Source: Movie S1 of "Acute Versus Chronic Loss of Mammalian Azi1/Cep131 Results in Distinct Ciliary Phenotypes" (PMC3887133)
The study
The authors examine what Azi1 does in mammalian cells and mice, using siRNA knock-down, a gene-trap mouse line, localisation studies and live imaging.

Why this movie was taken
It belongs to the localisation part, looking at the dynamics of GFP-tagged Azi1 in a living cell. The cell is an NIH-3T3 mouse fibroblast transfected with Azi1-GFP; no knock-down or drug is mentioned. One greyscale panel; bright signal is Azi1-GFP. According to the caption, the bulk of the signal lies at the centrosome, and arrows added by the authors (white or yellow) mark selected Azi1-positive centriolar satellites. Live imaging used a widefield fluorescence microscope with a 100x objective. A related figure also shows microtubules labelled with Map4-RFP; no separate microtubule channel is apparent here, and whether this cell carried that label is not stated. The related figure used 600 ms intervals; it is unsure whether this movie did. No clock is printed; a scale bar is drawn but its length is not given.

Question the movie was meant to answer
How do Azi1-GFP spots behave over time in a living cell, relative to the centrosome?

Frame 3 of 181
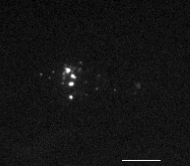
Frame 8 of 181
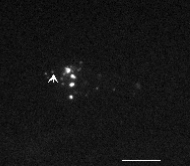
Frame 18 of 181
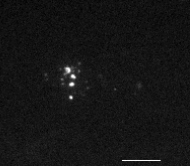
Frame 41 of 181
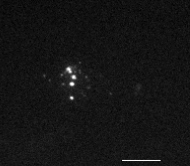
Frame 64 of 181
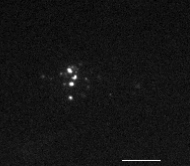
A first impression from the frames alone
A shared stopping place for granules arriving from inside and outside. Seen: the first arrowed granule stops here by frame 4, and the sampled frames show a spot near the same place almost continuously afterwards. A neighbour joins it at about frames 3-8, and much later the granule arrowed at frame 126 runs outward and stops at the same place by 134. Thus an inward run and an outward run end at one location about 130 frames apart. The notes treated these as separate episodes; the outer spot may even be the first granule, though identity across frames is inferred. Known: cargo often pauses at microtubule crossings. Inference: the cell may have a persistent capture site here, such as a crossing, a membrane contact or a satellite that holds others.

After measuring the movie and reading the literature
Two travelling granules stop side by side
In one mouse fibroblast, a centrosomal-protein granule that ran inward and another that ran outward about 130 frames later stopped some 3 pixels apart, but only the first actually stayed at the place, so a shared docking site is not supported.

Centriolar satellites are small granules that ride microtubules to and from the centrosome. The first reader proposed that one outer location stops granules coming from both directions. The decisive tests went against this or cannot be run: only one of three granules parks at the place, two runs are too few for a clustering test, and no microtubule channel exists.

The two runs are real (2 runs, 1 cell). Granule A enters from the left at 3.5-5 px per frame and halts at about (45.7, 73.4) by frame 4. The yellow-arrowed granule B travels outward along almost the same line and stops by frame 135 about 3 px from A. A faint companion, C, is nearby.

Tracking weakens the fixed stopping place. A drifts to 3.9 px from its first position in frames 56-74, when reference granules hardly move, and later returns. The location is empty within 2.5 px throughout frames 50-74. Of parked frames, A spends 130 of 159 within 2.5 px of the site, B 3 of 55 and C 0 of 88. B settles 6 px away, so the bright final outer spot is B rather than the first granule. A stop near parked A has a chance of roughly 8-20% under simple models, before allowing for choosing the place afterwards.

One further event was noticed. Around frame 148 C fades to the fitting floor and B's fitted amplitude steps from 44 to 55. The raw rise is only 14%, but six reference granules do not rise clearly at that time. This could be B joining with C. It is a single widefield event, and overlap or focus remains possible. Close approach alone is not enough: A and C come within 4.5 px in 21 of 138 frames and A stays about 3 px from B for frames 134-150 without joining.

The source paper already describes bidirectional saltatory movement with sometimes long stationary periods, citing this movie. Figure 2G shows microtubules for one inward run, not this site. The nearest other paper reports pauses, fusion and splitting of CCDC66 satellites. My searches returned no shared satellite stop, but they match only titles and abstracts.

Seen: two runs ending side by side, then drifting apart. Inferred: ordinary pausing along a common path (about 65%), with granule contact the main rival (20%) and a capture site less likely (10%). Cause and microtubule involvement at this place are untested. The sperm movies cannot test repetition.

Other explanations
1. Granule encounter: B is stopped by meeting A or C, and then joins with C (about 0.2). For: B stops at near-contact; 1 event in which C is lost and B brightens while A and six reference granules do not; satellite fusion is published. Against: A and C are within 4.5 px in 21 of 138 frames and A and B average 3.0 px for frames 134-150, both without joining; A and B later separate to 6.0 px; their steps do not correlate (r -0.07 and 0.18), though their y positions do weakly (rho 0.42, and 0.56 for 152-181), which slow drift could give; the raw rise is only 14%, less than the fitted 24%; overlap in depth, focus change and fit crosstalk are not excluded.

2. Persistent docking site such as a microtubule crossing, membrane contact or anchored satellite (about 0.1). For: A leaves and returns to within 1 px. Against: empty within 2.5 px for frames 50-74; B and C hardly park there (3 of 55, 0 of 88); stops not beyond simple chance.

3. Artefact such as drift, focus or mistaken identity (about 0.05). For: A and B overlap in 134-150; one reference granule drifts about 2 px late; the bright centre is saturated and dims. Against: separate tracks in the kymograph, and reference granules nearly still when A leaves in 56-74.

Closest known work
PMC6776500 (opened, passages), the nearest: tracked GFP-CCDC66 satellites. Same: directional runs interrupted by stationary pauses, and fusion and splitting between individual satellites. Differs: other marker and cells; no shared stop found in the passages read. What is left as new is small: one example of two Azi1-GFP runs ending side by side, and one possible joining beside them.

PMC3887133, the source (opened, passages): bidirectional runs and long pauses of the same protein; no shared stop.

PMC5219025 (opened, passages): review of satellite movement and aggregation; no specific stop site found.

PMC6070812 (opened, passages): satellites immobile beside the centrosome under osmotic stress; a different condition.

PMC7873188 (not opened, abstract): axonal vesicles pause at microtubule ends; a possible mechanism, in neurons.

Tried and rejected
Step correlation as a sign of tethering: A-C and A-B near zero. Position correlations were mixed (A-C -0.56 and 0.56 in frames 4-55; A-B y 0.42-0.56) and confounded by slow drift. Automatic linking broke or swapped tracks here and was replaced by fitting. C's own change point (frame 144) is four frames before B's (148), because C is near the fitting floor; this also weakens the joining claim. The intensity sum of the whole cluster changed 847 to 799, which fits joining but equally fits overlap. A movie-wide randomised stop map was not done, for too few runs. The second white-arrowed granule (frame 8) starts near (53, 71) and moves inward, so it is not a third arrival.

